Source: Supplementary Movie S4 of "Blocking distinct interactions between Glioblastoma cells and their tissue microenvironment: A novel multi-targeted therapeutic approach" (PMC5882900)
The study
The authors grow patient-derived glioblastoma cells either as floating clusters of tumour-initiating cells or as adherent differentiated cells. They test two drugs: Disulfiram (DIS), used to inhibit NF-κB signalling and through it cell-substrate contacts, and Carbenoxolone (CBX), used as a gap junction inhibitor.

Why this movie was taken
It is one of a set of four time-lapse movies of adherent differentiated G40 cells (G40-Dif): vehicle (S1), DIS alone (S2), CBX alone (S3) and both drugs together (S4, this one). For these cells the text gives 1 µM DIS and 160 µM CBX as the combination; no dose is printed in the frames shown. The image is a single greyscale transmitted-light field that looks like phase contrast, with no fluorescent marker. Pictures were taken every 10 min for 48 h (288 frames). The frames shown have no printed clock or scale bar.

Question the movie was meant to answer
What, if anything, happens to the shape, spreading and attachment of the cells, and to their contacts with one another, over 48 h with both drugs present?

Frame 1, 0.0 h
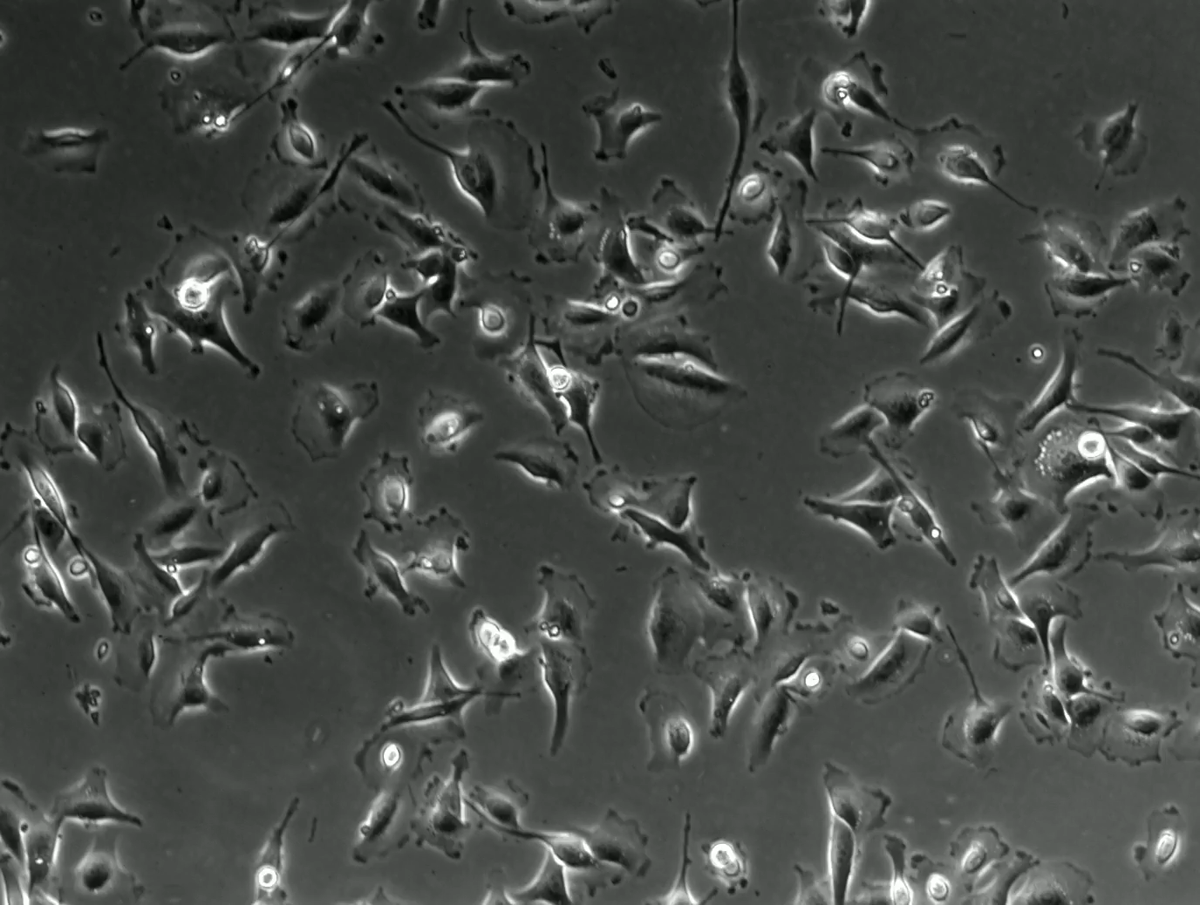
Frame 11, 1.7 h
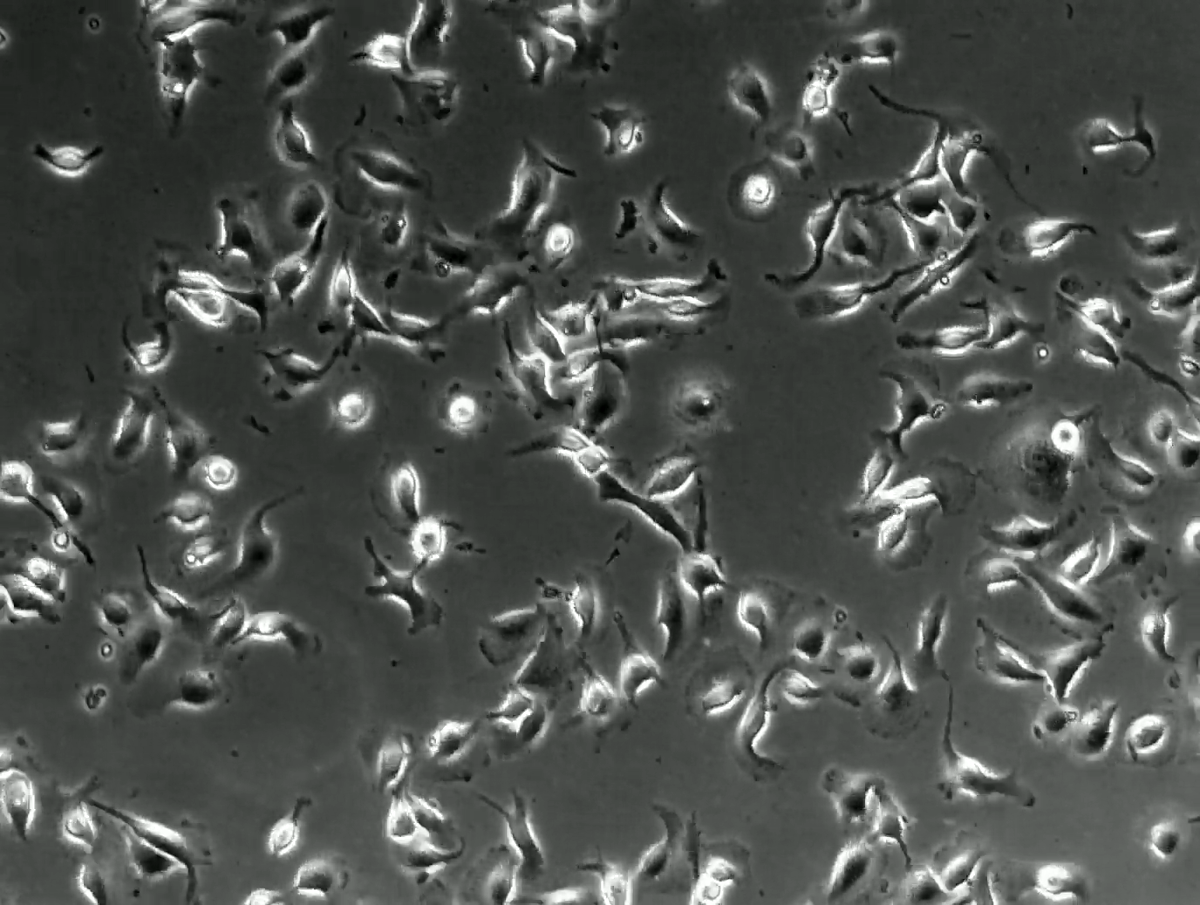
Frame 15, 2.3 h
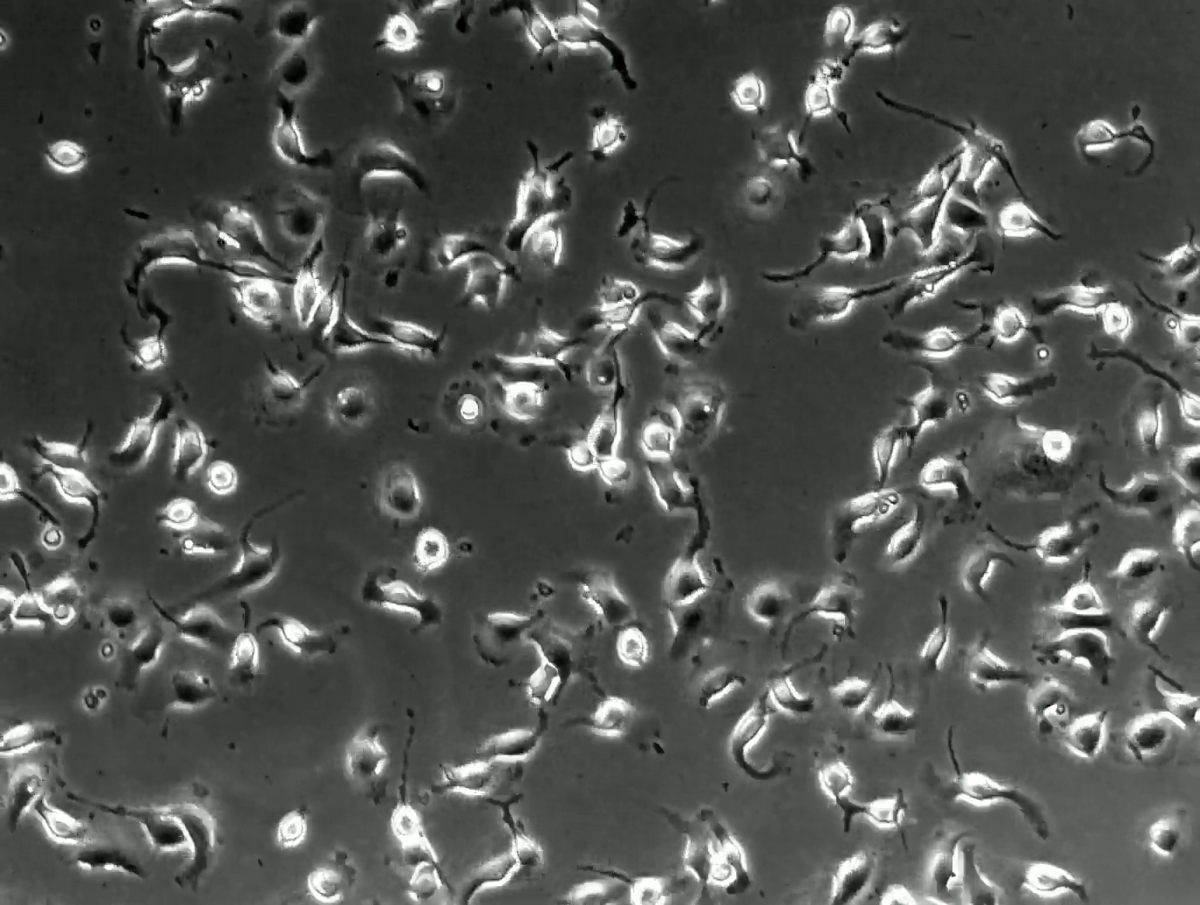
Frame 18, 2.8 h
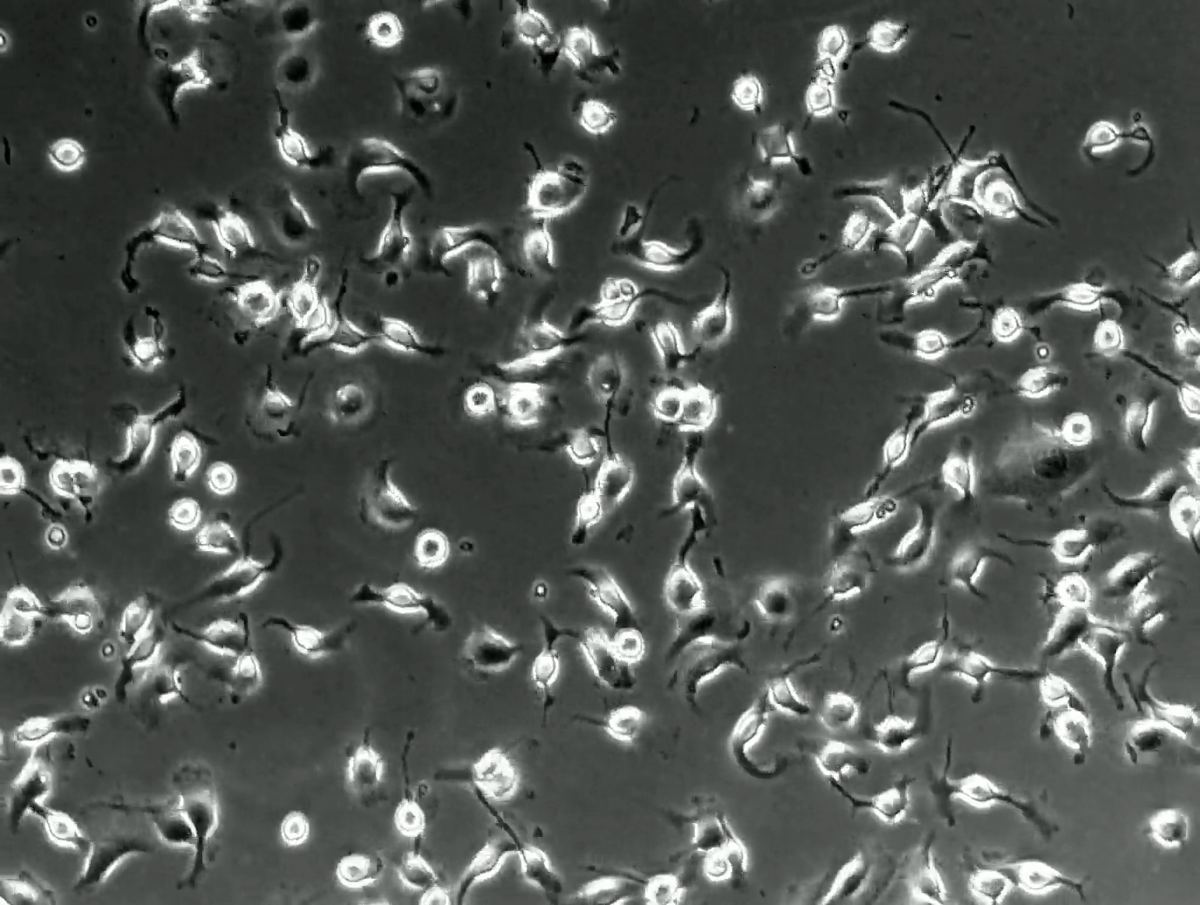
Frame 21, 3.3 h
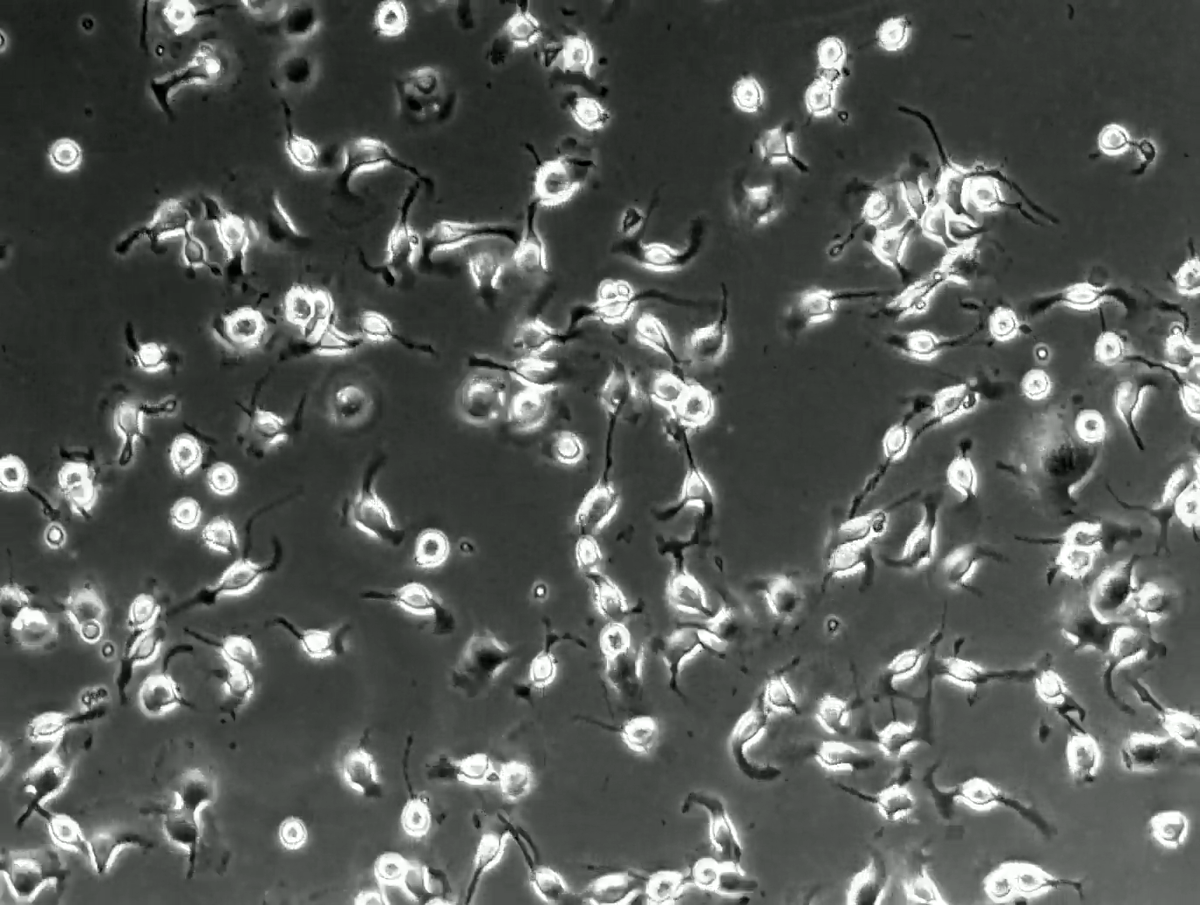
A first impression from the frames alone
One stationary cell rounds, re-spreads radially, rounds again, survives about a day and then balloons. Seen: one cell at nearly the same place is spread at 0 h, bright and drawn in at 1.3-1.7 h, and a thick centre on a smooth circular rim from about 2.3 to 5.9 h. It gains corners by 7 h, is a disc by about 12 h, and by 35.6 h has a dark dome over a bright cap. The notes describe these stages without linking them as one cell. Established: symmetric radial spreading is typical of freshly plated cells before they polarise. Inference: the first rounding was reversible and the cell still had actin and adhesion machinery, but it failed to polarise or mature its adhesions, so a later, second loss of grip became the stable one. Its near-fixed position suggests some tether remained even as a disc.

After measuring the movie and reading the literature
One drug-treated cell loses its grip in stages
Under both drugs, one brain-tumour cell thickened over an hour and a half, went dull again inside a smooth thin ring for about three hours, rounded up by half a day and blistered at about 33 hours, but the ring never moved outward, so a true re-spreading is not shown.

One isolated glioblastoma cell, followed for 48 h under Disulfiram and Carbenoxolone, is a single cell throughout. The test that the first reader's story needs, outward movement of a new edge, came out against it.

The cell starts flat with a ruffled, lopsided lamella. In 1.5 h its body brightens more than fourfold while the lamella is drawn in; by 2.5 h the body is as dull as at the start (38, 170, 25 at 0, 1.3 and 2.5 h). Fixed specks keep their contrast, so focus is an unlikely cause. A smooth circular rim is then visible for about three hours. It crenates from about 6 h, and the cell is a disc by 13-14 h. At 33.5 h it blisters at opposite poles and keeps a dark dome. About fifteen late cells, counted by eye, carry similar domes.

The re-spreading is the weak part. On the east side the old edge at 36-37 px fades, is missing for about half an hour, and is next seen at 31-32 px. North and west bands move inward. The southern rim does appear where none was visible from frame 4 to 15, but the bright body was lying over that side and then shifted away. After frame 16 no side advances. An averaged depth test was not significant. A freshly plated cell would advance its edge. I therefore favour a body that thickens and relaxes over a retreating lamella; small true regrowth remains possible at about one in four.

The bright-dull-bright body sequence was seen in two cells, with about two partial cases, among 111 isolated windows, many of which held no trackable cell; the lasting rim was seen in one. The proposed tether is not supported: the disc's drift is low but ordinary. Actin, adhesion, polarity and the drug responsible are untested. Sampled frames of the vehicle, DIS and CBX movies showed no such ring, but no matched count was made.

The paper reports and plots the mass rounding in Fig. 4, and Fig. 5e and Supp. Fig. 8 give zero velocity and growing DNA fragmentation; no figure viewed follows one cell. The nearest work opened describes rounding after partial adhesion loss, with ability to re-spread retained; another shows drug-induced rounding well before death. What is left as new is a brief reversal of body thickness, as judged by phase brightness, in two cells with the drugs still present. It is a small observation of a known kind.

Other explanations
1. True small re-spreading: lamella lost at about 1.8-2.2 h and regrown as a symmetric rim. For: edge missing f12-f14 in E and SE, a rim in the S where none was visible f4-f15. Against: halo and body shift could hide it; no outward movement after f16; 1 cell. About 25%.
2. Swelling or dilution lowers phase brightness, rather than flattening. For: fast dimming, relief-shaded dome, the second cell dims at the same time. Against: full re-brightening, then about 20 h as a disc. Not tested; needs height or volume. About 10%.
3. Mitotic rounding and failed exit. Against: no plate or division seen. About 3%.
4. Focus or optical artefact. Against: specks steady, neighbours sharp. About 2%; the specks are only moderately focus-sensitive.
5. A different cell. Against: continuous frames. Under 1%.

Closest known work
Nearest: PMC10165398 (opened by passages). Interphase HeLa cells partly losing adhesion (Accutase, EDTA) round by actomyosin remodelling and can re-spread when moved to a substrate. Same: staged rounding from partial loss of grip. Left as new: only the reversal of body brightness with the drugs still present, in 2 cells; no such reversal appears in the passages read.
PMC6245879 (opened by passages): a drug disassembles focal adhesions and rounds cells, with little death before about 24 h. Same: rounding long before death. Differs: drug, cells; no reversal in passages read.
PMC6369430 (opened by passages): isotropic spreading and dome-like cells on soft substrates. Differs: there the edge advances.
PMC9328419 (abstract only): carbenoxolone inhibits IP3 calcium signalling and depolarises mitochondria, so gap junctions need not be the target.
PMC7614879 (abstract only): mitotic rounding and respreading.

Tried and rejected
Results against the reader's claim: rim never advances and recedes; averaged ring depth not significant; S-side rim may have been hidden by halo; 69 further windows gave no new case; tether not exceptional.
Failed methods: threshold area merged neighbours from f5, so no footprint area is claimed. Automatic bright-dull-bright count, 40 of 132: only 2 of the 18 lowest-ratio tracks viewed were real, so it is not used; 22 hits were not viewed. Bright-object counts are unreliable in controls, where halos of spread cells are counted. First tracking script crashed and was rerun.
Not run: matched dull-ring counts in the control movies; adhesion or height measurement (impossible here).

